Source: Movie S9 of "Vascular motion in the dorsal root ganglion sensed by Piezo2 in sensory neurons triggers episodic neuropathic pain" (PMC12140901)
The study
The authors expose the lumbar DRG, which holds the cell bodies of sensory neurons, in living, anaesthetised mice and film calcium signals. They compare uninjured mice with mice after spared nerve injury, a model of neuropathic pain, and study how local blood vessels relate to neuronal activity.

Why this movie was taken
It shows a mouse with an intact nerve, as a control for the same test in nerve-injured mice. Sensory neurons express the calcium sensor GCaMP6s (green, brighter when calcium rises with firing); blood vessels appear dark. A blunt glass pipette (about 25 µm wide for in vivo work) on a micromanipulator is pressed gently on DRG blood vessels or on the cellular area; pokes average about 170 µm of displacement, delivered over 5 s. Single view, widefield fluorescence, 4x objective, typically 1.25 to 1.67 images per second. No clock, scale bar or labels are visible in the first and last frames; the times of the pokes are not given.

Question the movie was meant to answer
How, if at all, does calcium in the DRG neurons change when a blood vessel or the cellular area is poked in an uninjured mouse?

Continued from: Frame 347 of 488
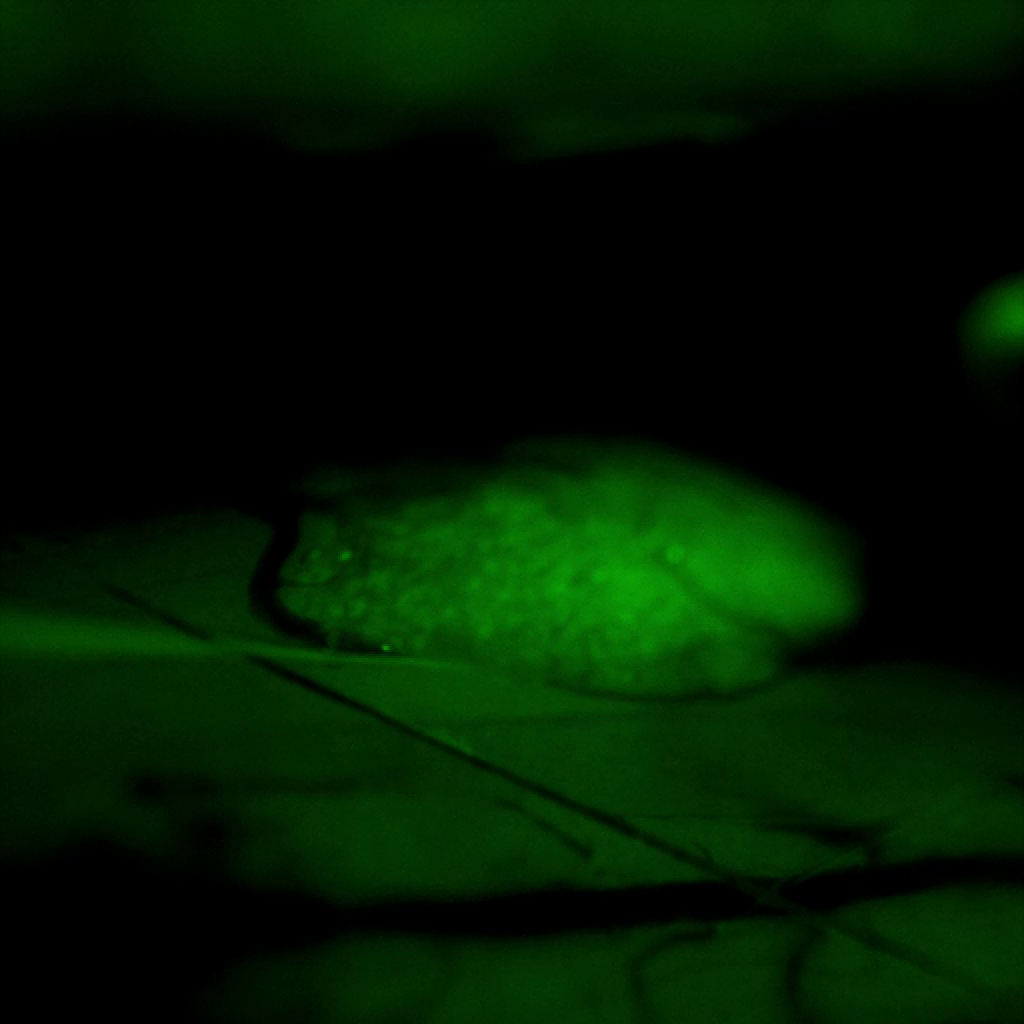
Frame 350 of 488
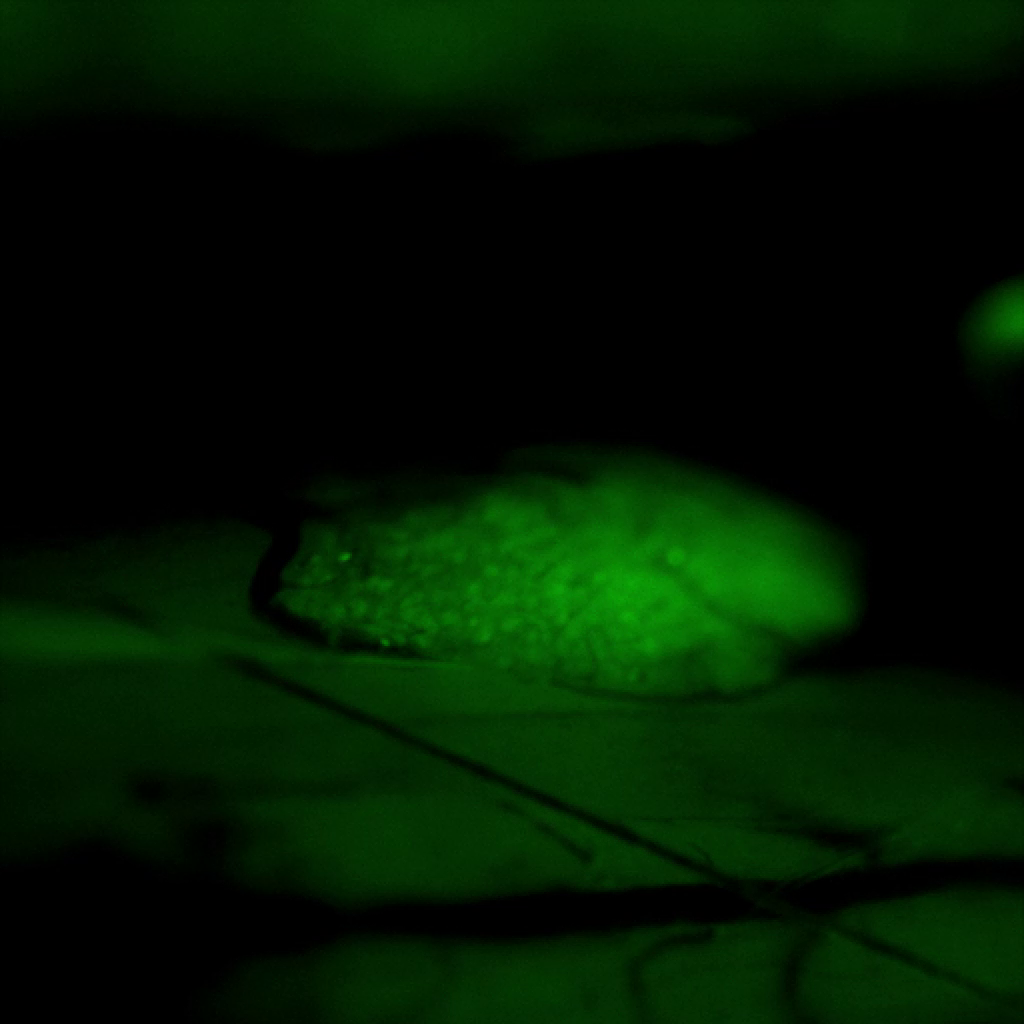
The press on the lower border eases over roughly 2 s (if each frame is one image), and the neurons do not respond to the release. The outer edge of the ganglion moves inward, almost to where it lay before contact, while the near end stays partly displaced toward the large vessel. The dome has therefore rebounded, but the shaft, still in place, probably keeps some load on the border.

Many small somata beside the large vessel and along the lower border gain contrast progressively and together with the dark gaps between them, while the fibre above the tract and the shaft blur. They are coming into a deeper focal plane as the tissue rises or the focus is lowered, so this is not evidence of firing.

The small bright cell beside the pipette becomes less prominent rather than brighter, and no neighbour flares alone. The large vessel stays dark and continuous at its bend, and the border vessel shows more clearly above the shaft.

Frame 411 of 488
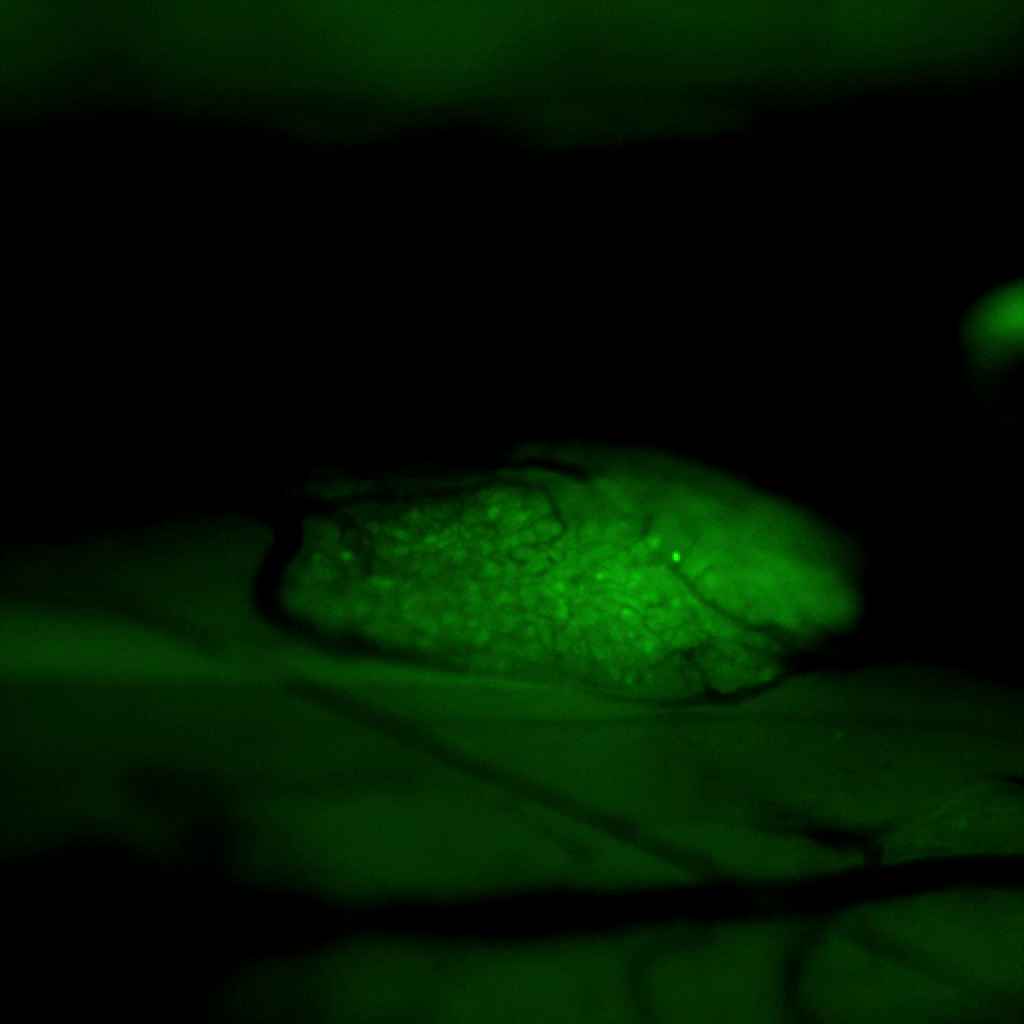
The pipette advances along the ganglion's lower border and a new press begins there, with no clear calcium response so far. Over roughly 37 to 49 s (if each frame is one image), the tissue first relaxes fully as the shaft slides forward, the somata blurring while the fibre above the tract sharpens. The somata then resolve from the large vessel toward the far end as the focus descends. At that point the border vessel is still continuous.

A few images later it parts ahead of the shaft's tip, now near the middle of the border. The outer edge moves outward and the near end shifts toward the large vessel by a little under one per cent of the ganglion's length, and both hold to the end. Contact with force is therefore well supported, and part of the border vessel is probably emptied.

For about 8 to 11 s of this hold the somata are nearly steady and none clearly flares. The soma beside the finer vessel is bright again in its usual place. Small changes along the border follow a slight change of focus. A response during the blurred phase would have been hidden.

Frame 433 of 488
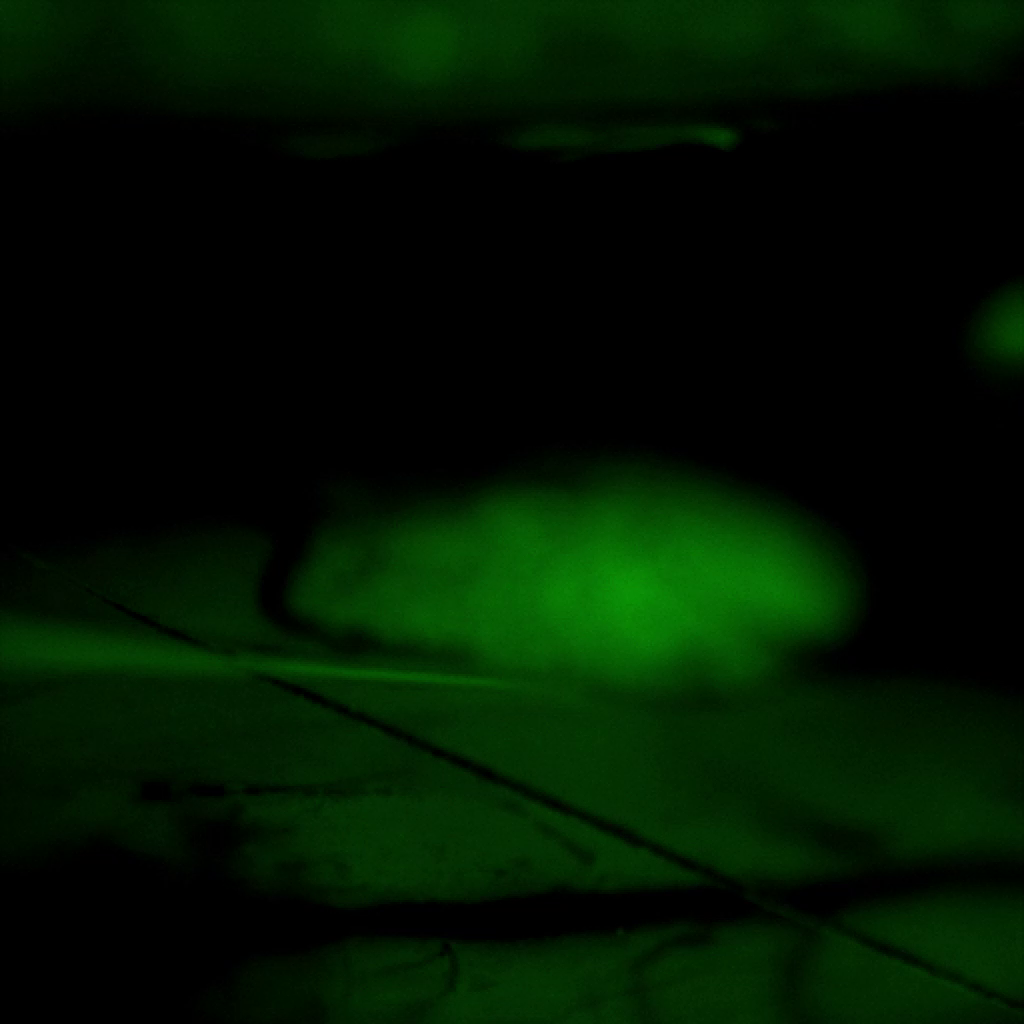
The press on the lower border is released, and a patch of border tissue at the pipette tip brightens briefly as the ganglion recoils. For most of the hold the field is steady and no soma responds. Then the shaft fades from the border, the near end and outer edge move back to their resting place within about four images, and a small bright patch appears where the tip had been. It grows over some 2 to 3 s (if each frame is one image) and is gone about two images later, while the border somata are still sharp. By then the border vessel is dark and continuous again.

Direct force could open mechanosensitive channels in a few border cells, but the timing points elsewhere. The patch lasts only as long as the tissue is moving, and it vanishes as the vessel refills, sooner than most GCaMP6s signals decay in somata. Border cells uncovered by the lifting glass, with the emptied vessel not yet absorbing their light, explain it better.

Nothing spreads to distant neurons. The focus then rises and the tapering shaft sharpens, so slower responses to the release are hidden.

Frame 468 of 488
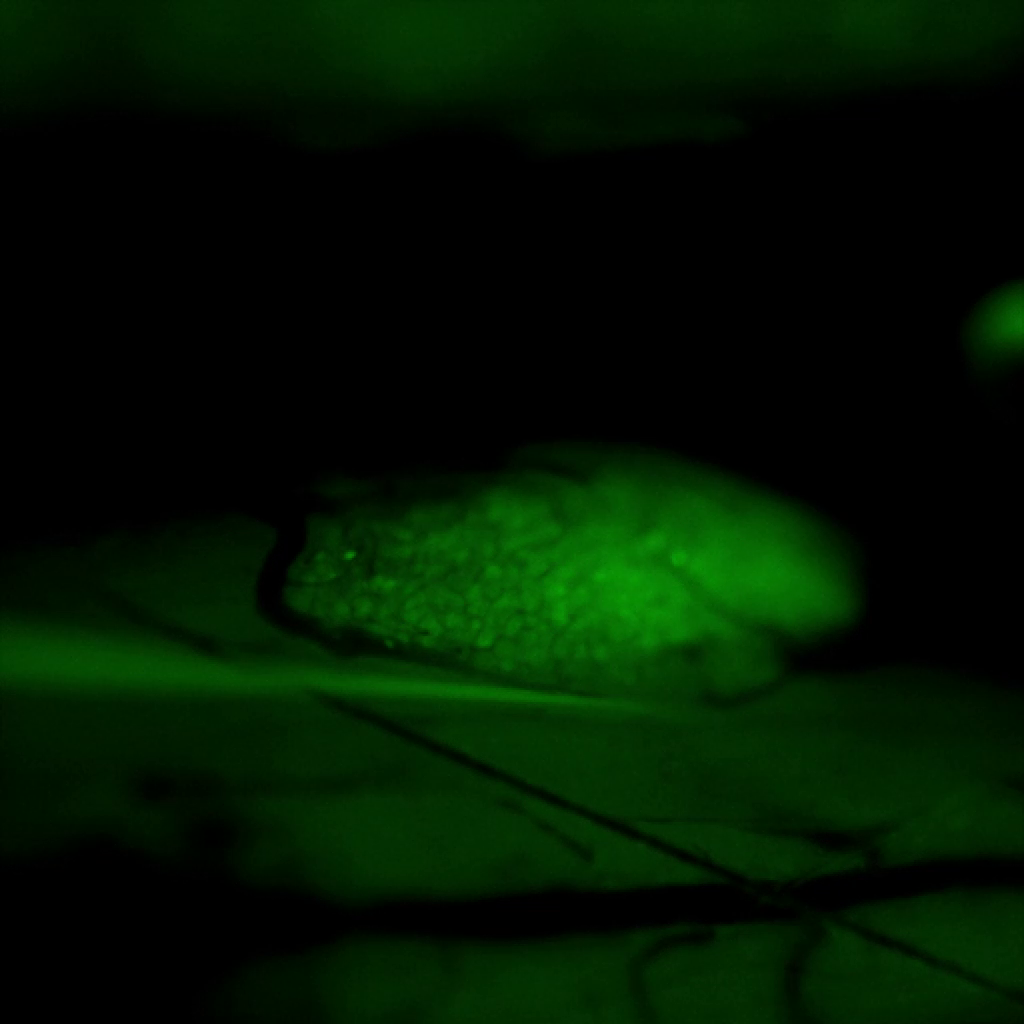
One soma in the middle of the ganglion fires, or at least raises its calcium, before the next press begins. The pipette first moves farther along the lower border while the ganglion is blurred, pushing its near end slightly toward the middle. The focus then descends and the somata sharpen, with no trace left of the bright patch at the earlier tip position.

The somata and fine vessels then hold steady for about 10 to 14 s (if each frame is one image). Late in this quiet stretch a small cell beside a branching vessel brightens by about 20% over some 4 s, while its neighbours and the vessel edges do not change. Refocusing would alter them too, so a calcium transient is the better reading. No new tissue movement precedes it, which favours spontaneous firing, although the shaft was already lying beside the border.

In the last few images the border vessel parts ahead of the tip and the ganglion shifts toward the large vessel by about one per cent of its length, so another press has begun. No other neuron flares with it, and the active cell already starts to fade.

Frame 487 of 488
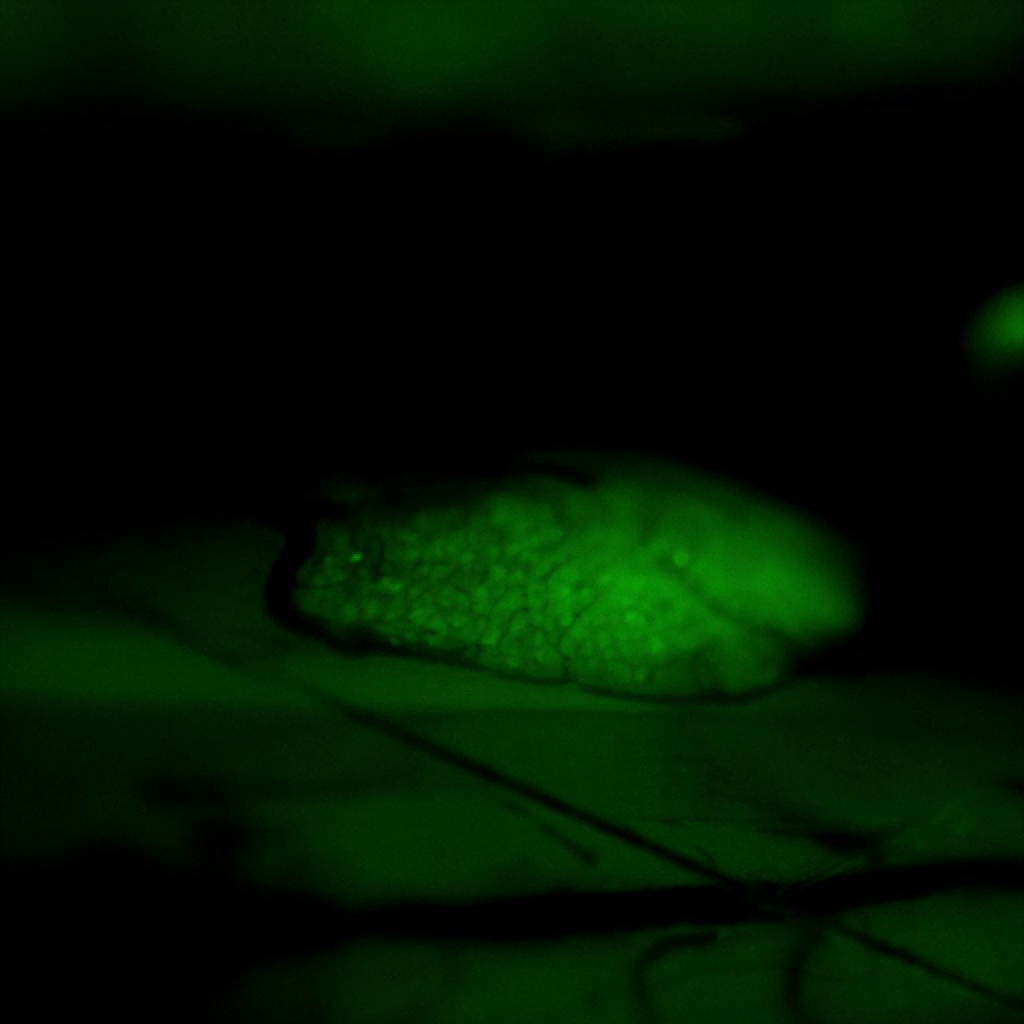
The press on the lower border is held and released, and the neurons end it with no clustered response. For about 5 to 7 s (if each frame is one image) the ganglion stays shifted toward the large vessel and the border vessel stays parted at the tip. Then, within about four images, the vessel darkens from both sides and the tissue returns almost exactly to where it lay before contact, so the deformation is elastic. The single soma that brightened before the press fades back to its baseline within the first few images, and no other joins it.

Somata then sharpen as the focus descends, together with the fine vessels between them. The soma by the finer vessel stays bright.

A bright streak flashes beside the shaft as the press is released, then appears nearer the tip and is gone within a few seconds. A cell body would stay in place, so this is probably light caught by the moving glass. It makes the earlier patch at the tip more likely optical too.

The border vessel ends dark and continuous, so its parting was reversible. The pokes evoke no convincing clustered rise in this uninjured ganglion, though weak, deep or blurred responses could be missed.

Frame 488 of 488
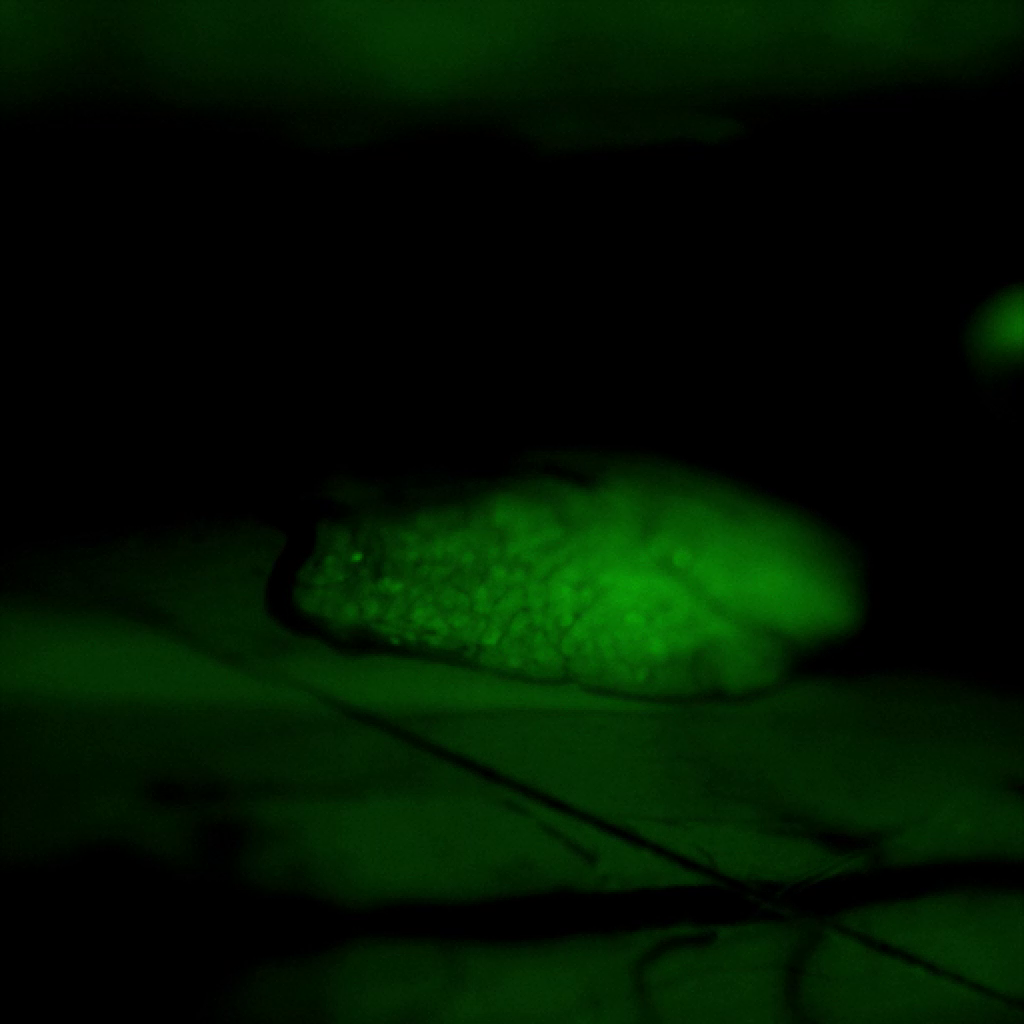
The neurons stay at baseline in this last image interval, under a second if each frame is one image. Somata across the middle and far end soften slightly while the fibre above the tract becomes thinner and sharper, so the focus has risen a little and calcium has not fallen. The soma beside the finer vessel and the small bright cell near the large vessel keep their places and stand out as before. The large vessel and its border continuation remain dark and continuous, so no occlusion persists at the sites that were probably pressed.

The movie ends too soon after the last probable press to exclude a slow response, for example one relayed by the vessel wall or satellite glia. What it does show is that an intact ganglion, after several probable presses, has no lasting or spreading calcium rise. Whether injury makes these neurons more responsive needs the matching movie from nerve-injured mice.

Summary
Sensory neuron somata sit among satellite glia and a dense vessel network in the DRG. If force on a vessel or cell opens mechanosensitive channels and drives firing, calcium enters and GCaMP6s brightens. If each frame is one image, the movie lasts about 5 to 6.5 min.

The whole ganglion shifts at frames 11 to 13, probably by stage or body movement. Nine probable presses follow, each recognised by a reversible shift of the tissue and most by a gap in a vessel: the lower border (about 31 to 62), the tract beside the ganglion (88 to 109), the large vessel's bend (142 to 166), its other end twice (194 to 206 and 219 to 238), the bend again (265 to 278), and the lower border three times (327 to 350, 394 to 429 and 464 to 480).

Most neurons stay near baseline throughout. Four single somata brighten for a few seconds (peaks near 44, 51, 237 and 463), but no cluster forms. Other brightness changes follow focus, and the slow dimming of the whole field is probably bleaching.

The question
In this uninjured ganglion, poking the large vessel evokes no clustered or spreading calcium rise. The best evidence is frames 142 to 166 and 265 to 278, where the lumen parts and refills while nearby somata are resolved and steady. The two presses at the other end agree less securely, because the indented corner goes out of focus.

The lower border is clearly pressed too, but the border vessel is compressed with the cells, so the cellular area is not tested on its own. The patch at the tip (427 to 430) vanishes as the vessel refills and is probably optical. By contrast, in the matching movie of a nerve-injured mouse, more than a dozen somata light up around the poked vessel and stay bright for many seconds. One mouse of each kind cannot establish the difference.

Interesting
First, single somata fire alone. Two brighten during the first border press, one during the second press at the vessel's other end, and one before the last press. Rises of about 15 to 30% over a few seconds with flat neighbours make calcium likely. All lie well away from the pipette or start outside a press, so spontaneous firing is probable, but a weak remote response is possible. Longer unpoked recordings, and lidocaine on the nerve, which silences spontaneous firing and reveals true baseline [PMC11017743], would help. Lidocaine would also test the two small somata that stay bright throughout.

Second, the neurons tolerate strain. Each press moves the ganglion by roughly 0.5 to 2% of its length, and it mostly springs back within 2 to 4 images. I am confident of the movement, not of the force reaching each soma. Tracking somata in three dimensions with measured force would test it.

Third, the vessel at the bend becomes dark and continuous within about four images (164 to 167) and about two (277 to 279), perhaps 1 to 3 s. The wall may recoil passively and refill without lasting spasm. Tissue recoil at the same moments argues against mere cover by the shaft. Labelled plasma and a diameter measurement, with and without a vasoconstrictor, would show this.

